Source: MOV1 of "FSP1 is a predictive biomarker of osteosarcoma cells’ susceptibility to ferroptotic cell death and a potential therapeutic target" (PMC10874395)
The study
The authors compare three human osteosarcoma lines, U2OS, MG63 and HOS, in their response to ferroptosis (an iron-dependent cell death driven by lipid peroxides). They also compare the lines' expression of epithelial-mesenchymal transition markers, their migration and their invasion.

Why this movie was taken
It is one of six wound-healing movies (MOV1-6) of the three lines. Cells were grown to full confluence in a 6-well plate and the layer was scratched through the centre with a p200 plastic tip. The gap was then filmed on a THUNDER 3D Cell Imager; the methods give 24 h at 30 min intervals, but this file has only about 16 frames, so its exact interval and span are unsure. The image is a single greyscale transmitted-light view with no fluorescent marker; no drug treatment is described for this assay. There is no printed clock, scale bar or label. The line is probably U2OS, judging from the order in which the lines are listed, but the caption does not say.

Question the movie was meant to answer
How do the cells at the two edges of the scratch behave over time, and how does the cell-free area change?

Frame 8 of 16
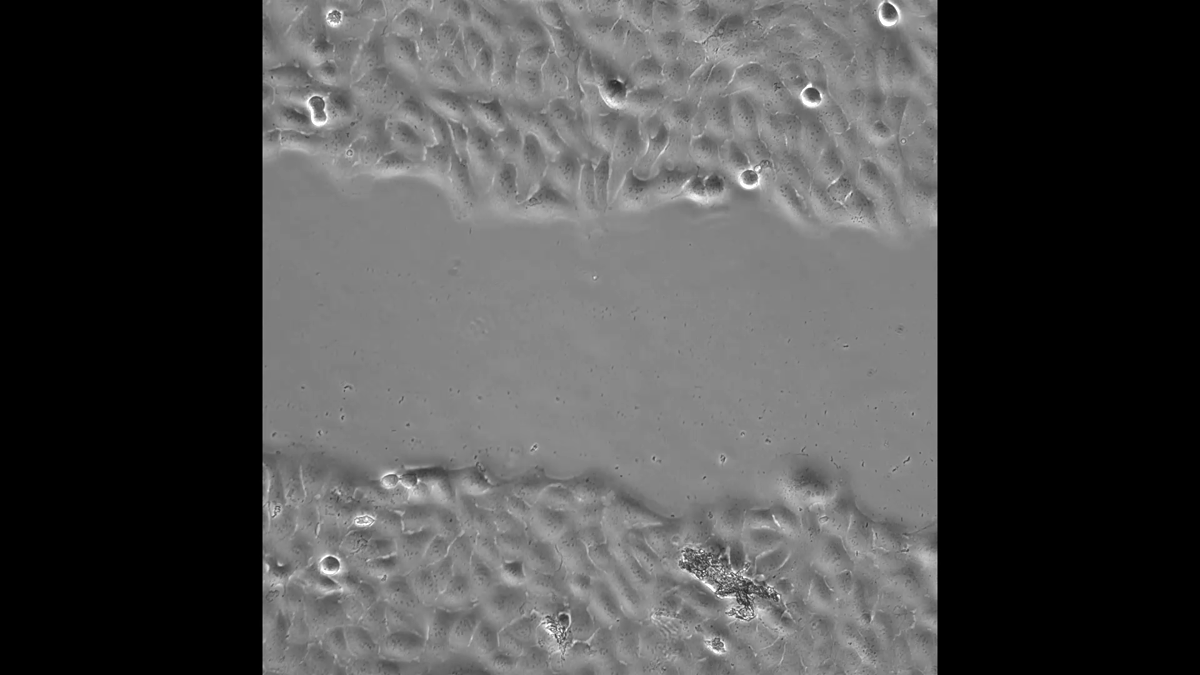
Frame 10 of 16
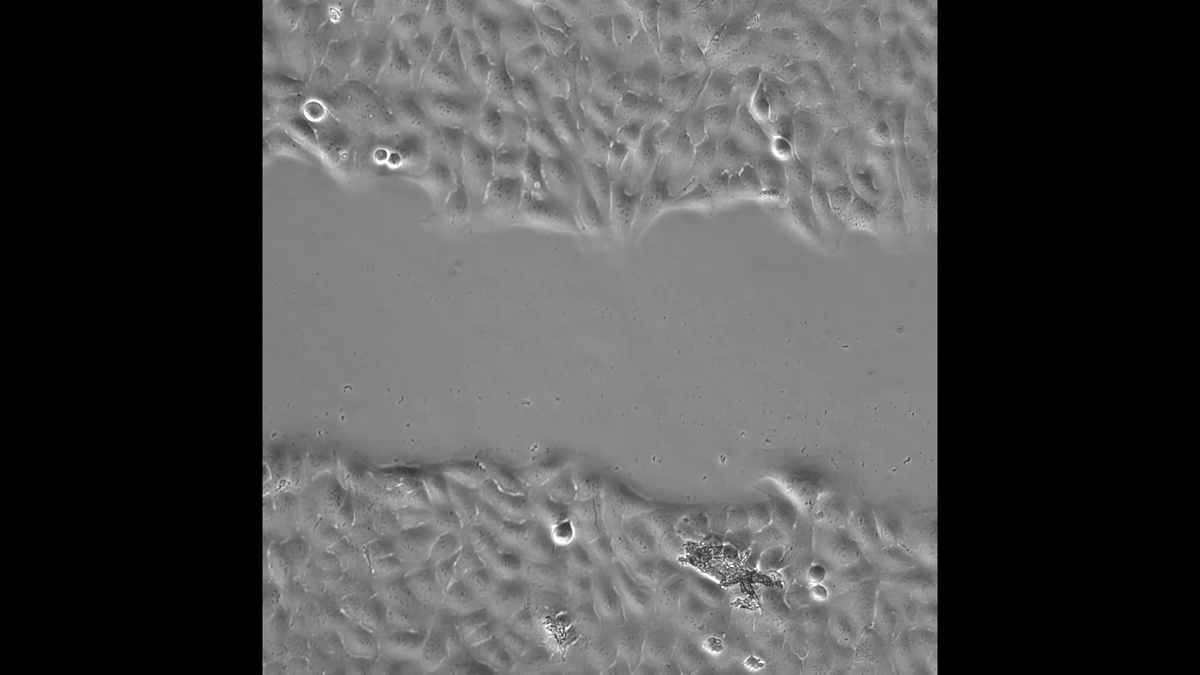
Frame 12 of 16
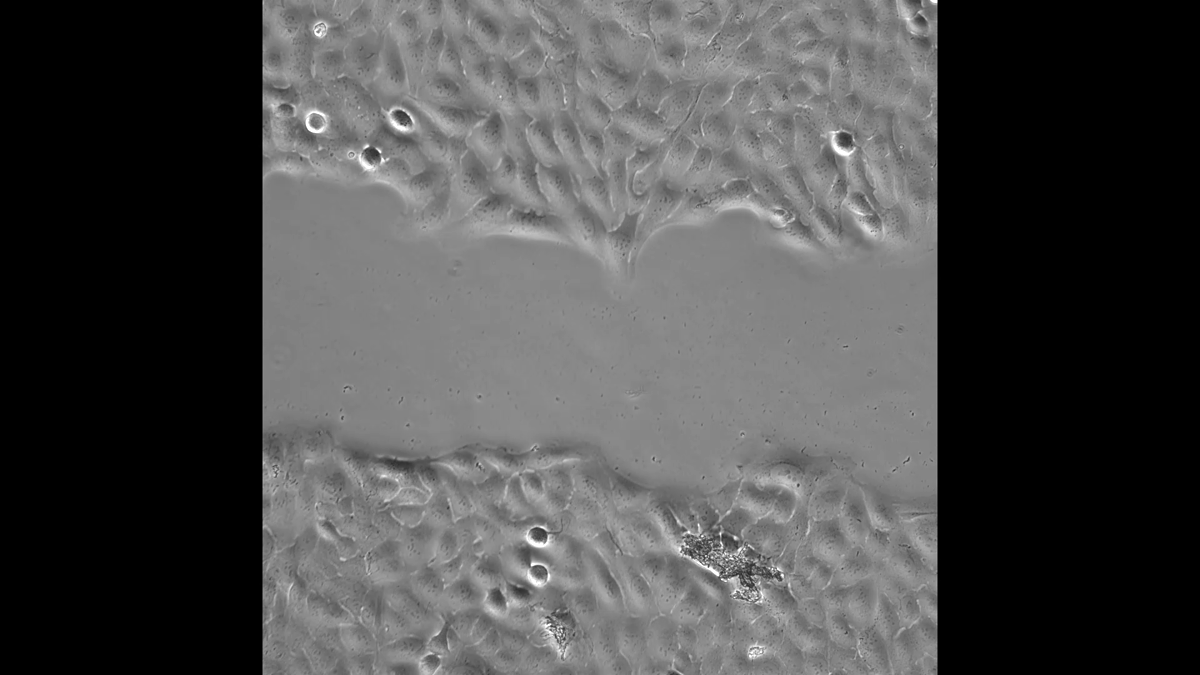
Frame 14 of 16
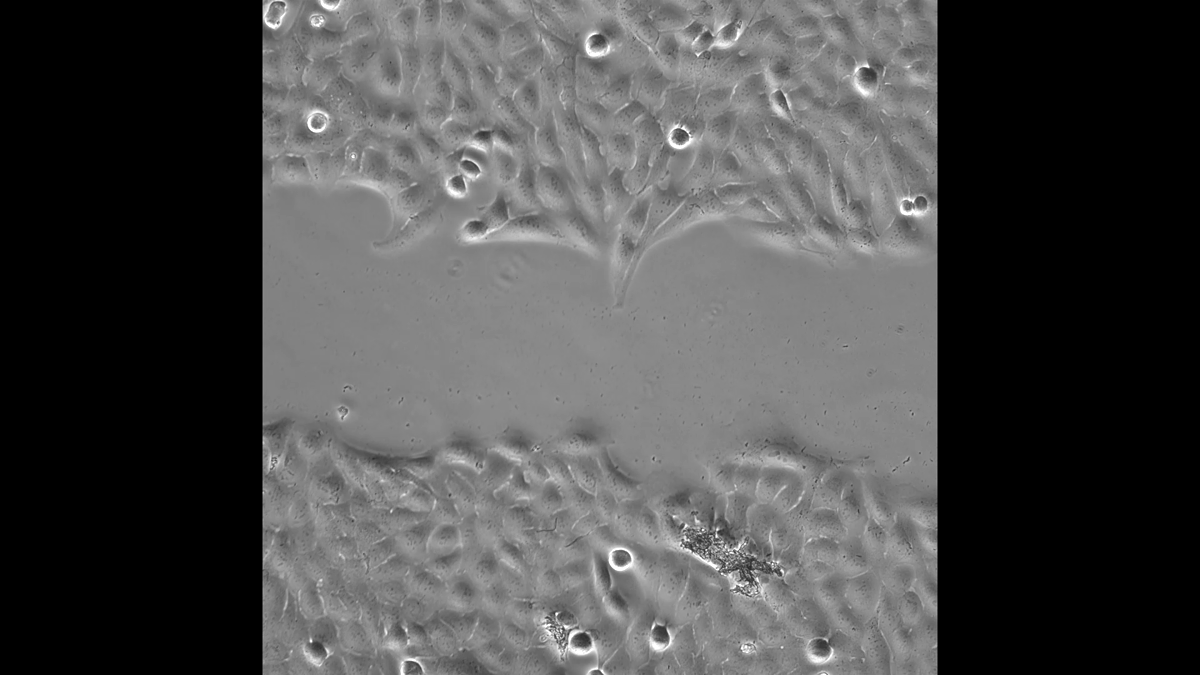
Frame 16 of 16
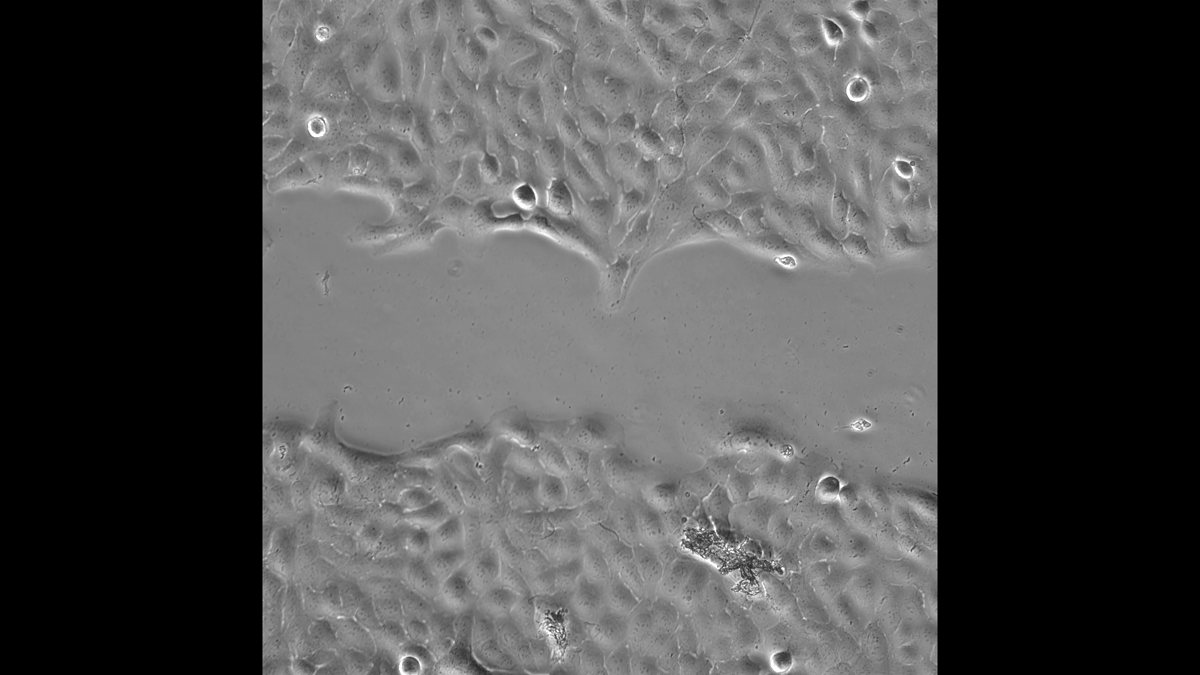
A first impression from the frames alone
The leading point keeps its gain while the cell at its apex rounds and probably divides. Seen: at frame 12 a granular leader fills the point. At frame 13 a bright touching pair sits there, yet a slender process reaches further into the gap than the frame 12 tip did. By frames 14-15 elongated cells occupy the point, its tip stays ahead and its gain becomes small. Stretches elsewhere stalled after division, so rounding does not always cost the edge its lead. Established: mitotic cells can keep integrin sites in retraction fibres. Inference: a retained process marks the track for the daughters, or a neighbour takes over the tip during rounding. The second fits better, because the process lines up with the border of the cell on its right.

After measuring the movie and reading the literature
Neighbour's strip may hold tip during leader's division
In one wound-edge point, the leading cell rounded up and apparently divided: its broad front was lost and the point gained almost nothing in that frame, but the tip stayed in place, probably because a thin strip of the neighbouring cell already lay beside it.

What cannot be settled comes first: no label or fine sampling shows who owns the process at frame 13, and the case is a single event.

The scratch margin in this U2OS movie forms a point in the middle of its upper edge. At frame 12 a granular leader fills it. At frame 13 its flat body is missing and two touching round cells lie slightly behind, with a slender process reaching into the gap. By frame 14 two spread cells occupy the site. The leader most simply divided between widely spaced frames. The field did not move.

The process does not reach meaningfully further than the old tip. The leader's very faint lamella already reached y about 300 at frame 12; the process ends at 302. The three previous steps gained 19, 16 and 13 px, the next 12. Covered area fell 17%, while control stretches beside it lost none. The division thus cost the point its breadth and nearly a whole step of advance, though not its furthest position.

The process is probably the right-hand neighbour's. Before and after the division a strip at this place lies between a cell-cell border and the free edge and runs into that neighbour. Its axis agrees within about 5 px at four heights through frame 13, and the upper end bends towards the neighbour's margin. Against this, the halo of the pair hides the base, the last 20 px were not resolved at frame 12, and the distal axis at frame 13 is 5-7 px off the later ones. A remnant of the leader, or a mixture, remains possible. The first reader's preferred option is therefore supported in part, with one change: the strip was already in place, so no rapid takeover is required.

I found one other division of a leader at a point, in MOV2. There the tip slipped 6 px and passed its old position two frames later, with a faint triangular remnant ahead and no evident neighbour strip. So strict holding is 1 of 2, and a strip 1 of 2. Two divisions away from a point gave no measurable retraction, so nothing general follows about stalling. MG63 and HOS gave no usable case.

The paper reports covered area only; Fig. 2B appears to show this point at the end, unmarked. Respreading over the mother's footprint is well known, and processes can persist in dividing leaders. This is a modest new case of familiar behaviour.

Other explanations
1. The process is a retained adhesive process of the dividing leader. About 25%.
For: it points to the pair; its end lies where the leader's lamella ended in frame 12; the distal axis does not match the later strip exactly. In MOV2 a faint triangular remnant stays ahead of a dividing leader (frame 13, about (903,251)), with tip y 287, 281, 281, 291 in frames 12-15. Retraction fibres and respreading over the footprint are established.
Against: a strip with nearly the same axis is there before rounding and still separate beside the respread daughter. Fibre-like lines ahead of a rounding edge cell elsewhere in this movie (frame 8) are thinner and fainter.
A mixture (neighbour's strip, with a leader remnant at its end) is also possible.

2. The pair came from a follower or an overlying cell. About 4%. For: coarse sampling. Against: the leader's body is missing at frame 13, no round cell lies there at frame 12, two spread cells are there at frame 14.

3. Drift, splice or focus artefact. About 1%. Static specks stay within 0.35 px.

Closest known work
PMC7614879 (passages read), the nearest: rounding cells stay attached by retraction fibres, and daughters re-occupy the mother's footprint. Same: daughters refill the leader's place. Differs: MCF10A cells, not a wound-edge leader; here the process is more likely a neighbour's.

PMC7619237 (passages read): protrusive tip cells and neural crest leaders can keep processes through 'isomorphic' mitosis; endothelial cells in 2D round fully. Same: a process at the front during a leader's division. Differs: here the leader rounds fully.

PMC6110746 (opened, division terms searched): followers' mechanics choose leaders; the passages returned do not treat leader mitosis.

PMC4654812 and PMC4610218 (openings only): tip-cell overtaking in models, and endothelial division in sprouts; other systems.

Left as new: one instance of a neighbour's strip probably spanning a leader's division at a scratch margin.

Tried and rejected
- Texture segmentation of the gap missed the faint frame 12 lamella; replaced by background subtraction.
- A noise-adaptive threshold failed in frames 15-16 because its noise window took in the lower margin; replaced by a fixed threshold.
- Two comparison divisions at the margin away from a point gave no measurable retraction (tip y: main frames 6-8, 214, 213, 224; MOV2 frames 8-10, 237, 238, 236). The windows include neighbours. By eye the edge flattened. These numbers do not support the first reader's statement that other stretches stall after division, and no such rate is claimed.
- Tracing the strip above the pair in frame 13 to show its owner: blocked by the halo above y about 247.
- MOV3 frame 10: a small round body on the process of a cell that stays spread, not a leader division.
- MOV2 frame 9 at (485,211): debris.

